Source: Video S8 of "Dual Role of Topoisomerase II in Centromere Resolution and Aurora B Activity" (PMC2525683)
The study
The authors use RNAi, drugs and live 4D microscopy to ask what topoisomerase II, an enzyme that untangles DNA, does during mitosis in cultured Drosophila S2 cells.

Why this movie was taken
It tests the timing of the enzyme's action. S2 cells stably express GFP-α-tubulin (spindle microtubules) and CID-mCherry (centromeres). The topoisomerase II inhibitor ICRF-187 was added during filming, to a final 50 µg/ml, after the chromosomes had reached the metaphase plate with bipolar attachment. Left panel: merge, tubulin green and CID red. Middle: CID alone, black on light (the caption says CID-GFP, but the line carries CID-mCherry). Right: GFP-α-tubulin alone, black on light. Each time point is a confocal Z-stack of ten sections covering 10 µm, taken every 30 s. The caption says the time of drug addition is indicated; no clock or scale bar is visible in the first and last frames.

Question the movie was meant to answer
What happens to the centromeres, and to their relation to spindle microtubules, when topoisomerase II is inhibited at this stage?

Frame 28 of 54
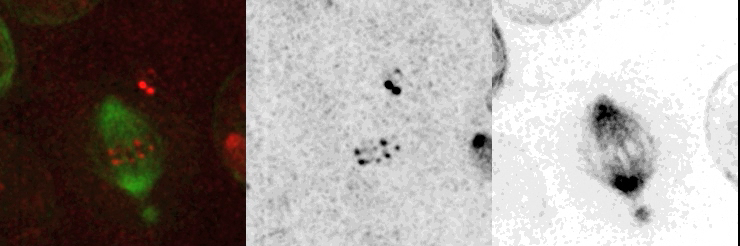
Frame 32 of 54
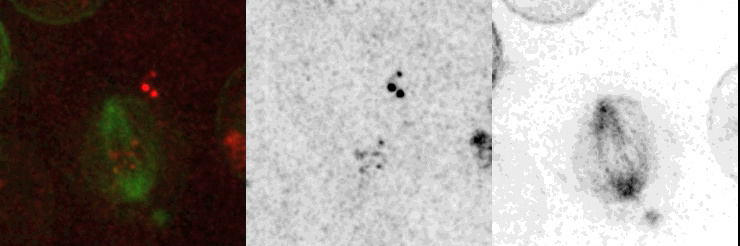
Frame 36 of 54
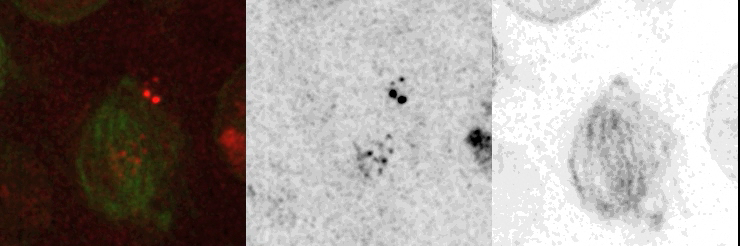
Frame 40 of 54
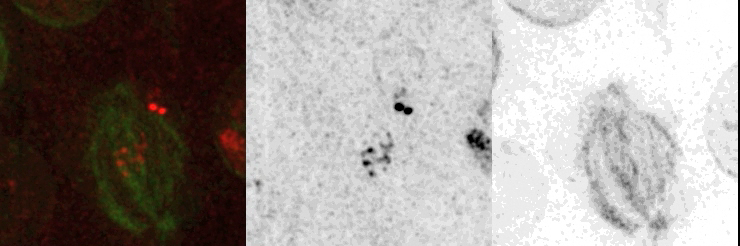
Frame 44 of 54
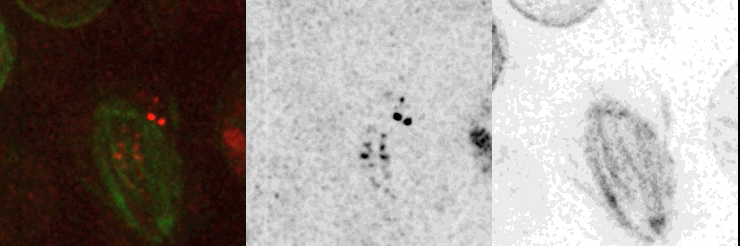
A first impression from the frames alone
Sister rows start to part, stop early, and stay in the middle while the spindle elongates around them. Seen: the two CID rows move apart between about frames 28 and 32, then remain one loose mid-spindle cluster through frame 41. Over the same period the poles lose tubulin and the spindle becomes a longer, wider barrel of bowed bundles. Established: in normal anaphase each sister set closes on its pole. Inference: the spindle's anaphase programme and chromosome movement have come apart, as expected if DNA links that topoisomerase II would clear still join sisters after bi-orientation. This bears most directly on the question the movie asks. Residual cohesin or weak kinetochore fibres could look similar.

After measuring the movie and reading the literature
Chromosomes stall mid-spindle while the spindle is remodelled
In the one fly cell filmed here, about 14 minutes after a DNA-untangling enzyme was blocked with the chromosomes already aligned, the centromeres loosened slightly and stalled mid-spindle for about 5 minutes while the spindle spread wide and grew about a fifth longer; the cause was not tested.

The tests that would settle the cause are missing from these files: a solvent control at metaphase, a DNA marker, cohesin and cyclin B reporters, and a second cell. What follows describes 1 of 1 cell.

Video S8 asks whether topoisomerase II still matters once chromosomes are bi-oriented. The printed answer is that attachments hold for 13 minutes. The movie continues for another 12 minutes, and something different happens there.

Until 13 minutes after the drug the centromere rows are stable. Around frames 29-31 they break into a looser cluster: axial spread rises from about 5-8 px to 9-12 px and stays there through frame 41. The bright poles lose focus while total tubulin is broadly kept, and the spindle opens into a barrel of bowed bundles: about 1.9 times larger in area, 117 instead of 80 px wide, and only 19-25% longer. The neighbouring cell's brightness is steady at that time, so this is not display scaling. The first reader's core observation is real, with corrections. Two intact rows are not seen to part. The spindle widens more than it elongates. The stall is temporary: from frame 42 centromeres string out along the spindle, ending about 0.3 spindle lengths apart.

The untreated cell of Video S7 moves its centromeres to 0.72 of spindle length while elongating from 119 to 209 px. With drug given an hour earlier (S9), separation is slow and incomplete but there is no barrel. S5 and S6 end too soon to test the stall. The full combination is therefore seen in 0 of 4 other movies.

Lingering DNA links are a natural explanation, and the paper shows bridges in ICRF-187 anaphases. Two facts weaken it. In fly embryos a related drug given in metaphase left only fine bridges and normal centromere separation (PMC5451211). And here the poles lose focus within a few minutes of onset, much sooner than in the control. A failing spindle that cannot pull, in a slipping or unwell cell, is almost as likely. Uncoupling of spindle remodelling from chromosome movement is seen; its cause, and any role of the drug, is untested.

None of the source passages or figures I opened shows or describes frames 30-54. Failed segregation with continued mitotic exit after topoisomerase II loss is well known, including in this paper. I score it a new case of a known kind. The useful point is the omission: attachment maintained for 13 minutes does not mean that this cell then segregated normally.

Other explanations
1. Abnormal spindle disassembly: loss of pole focus and kinetochore fibres, from mitotic slippage or a sick cell, leaves little to pull. About 35%. For: rapid loss of pole focus, widening, little elongation. Against: a bipolar array persists and centromeres later spread along it. Kinetochore fibres were not measured. Can coexist with DNA links.
2. Stress from light, medium change or solvent. About 10%. For: one cell, no solvent movie. Against: a stable plate for 13 min after addition.
3. Residual cohesin or cohesion fatigue. About 10%. For: scattering after long metaphase is known in human cells (PMC3149067). Against: those arrests are prolonged and mitosis persists, whereas here scattering coincides with spindle remodelling. The paper's double RNAi argues against cohesin after RNAi, not after acute drug.
4. Projection, rotation or display artefact. About 5%. For: the axis turns from about 90 to 65 degrees. Against: tilt cannot easily increase both length and width, and the neighbour excludes scaling for frames 31-40.

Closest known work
NEAREST, PMC5451211 (opened): fly embryos, ICRF-193 during metaphase arrest, then induced anaphase. Same timing of inhibition and CID readout; opposite centromere outcome: only fine bridges, normal centromere separation. Left as new: one S2 cell whose centromeres stall while the spindle barrels out.
PMC4207652 (opened): Drosophila Top2 alleles; bridges but no unseparated lagging chromosomes in weak-mutant brains; cites embryo injections that impaired segregation. Different timing.
PMC7231051 (opened): ICRF in human cells, longer metaphase, lagging or bridged anaphases.
PMC3149067 (opened): scattering after extended metaphase; rival mechanism.
PMC4686863 (abstract only): ICRF-193 with PICH loss, nondisjunction and aborted cytokinesis in chicken cells.
PMC3584997 (abstract only): near-normal spindle elongation in yeast cohesin mutants, so elongation is timed separately.
PMC2525683 (source, opened): bridges, lagging and timely mitotic exit without topoisomerase II.

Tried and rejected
Per-frame two-group gaps: outlier spots dominate many frames, so threshold-tested axial SD carries the claim. First spindle-length series: changed mask at frames 33-34 made a false jump; remeasured with one mask. First S9 segmentation failed in many frames and was redone; frames 121 and 129 still failed. My earlier argument that the polar tubulin rise seen in the control is absent here is withdrawn: the right panel is clipped at the poles in frames 21-30, and the unclipped merge shows a small rise, about 100 to 129, from frame 20 to 28. S7 length at higher thresholds fragments, and at frame 34 is 171 px even at the lowest. Late tubulin brightening: the neighbouring cell brightens too. Searches for drug added at metaphase in S2 cells found no direct report beyond the source.

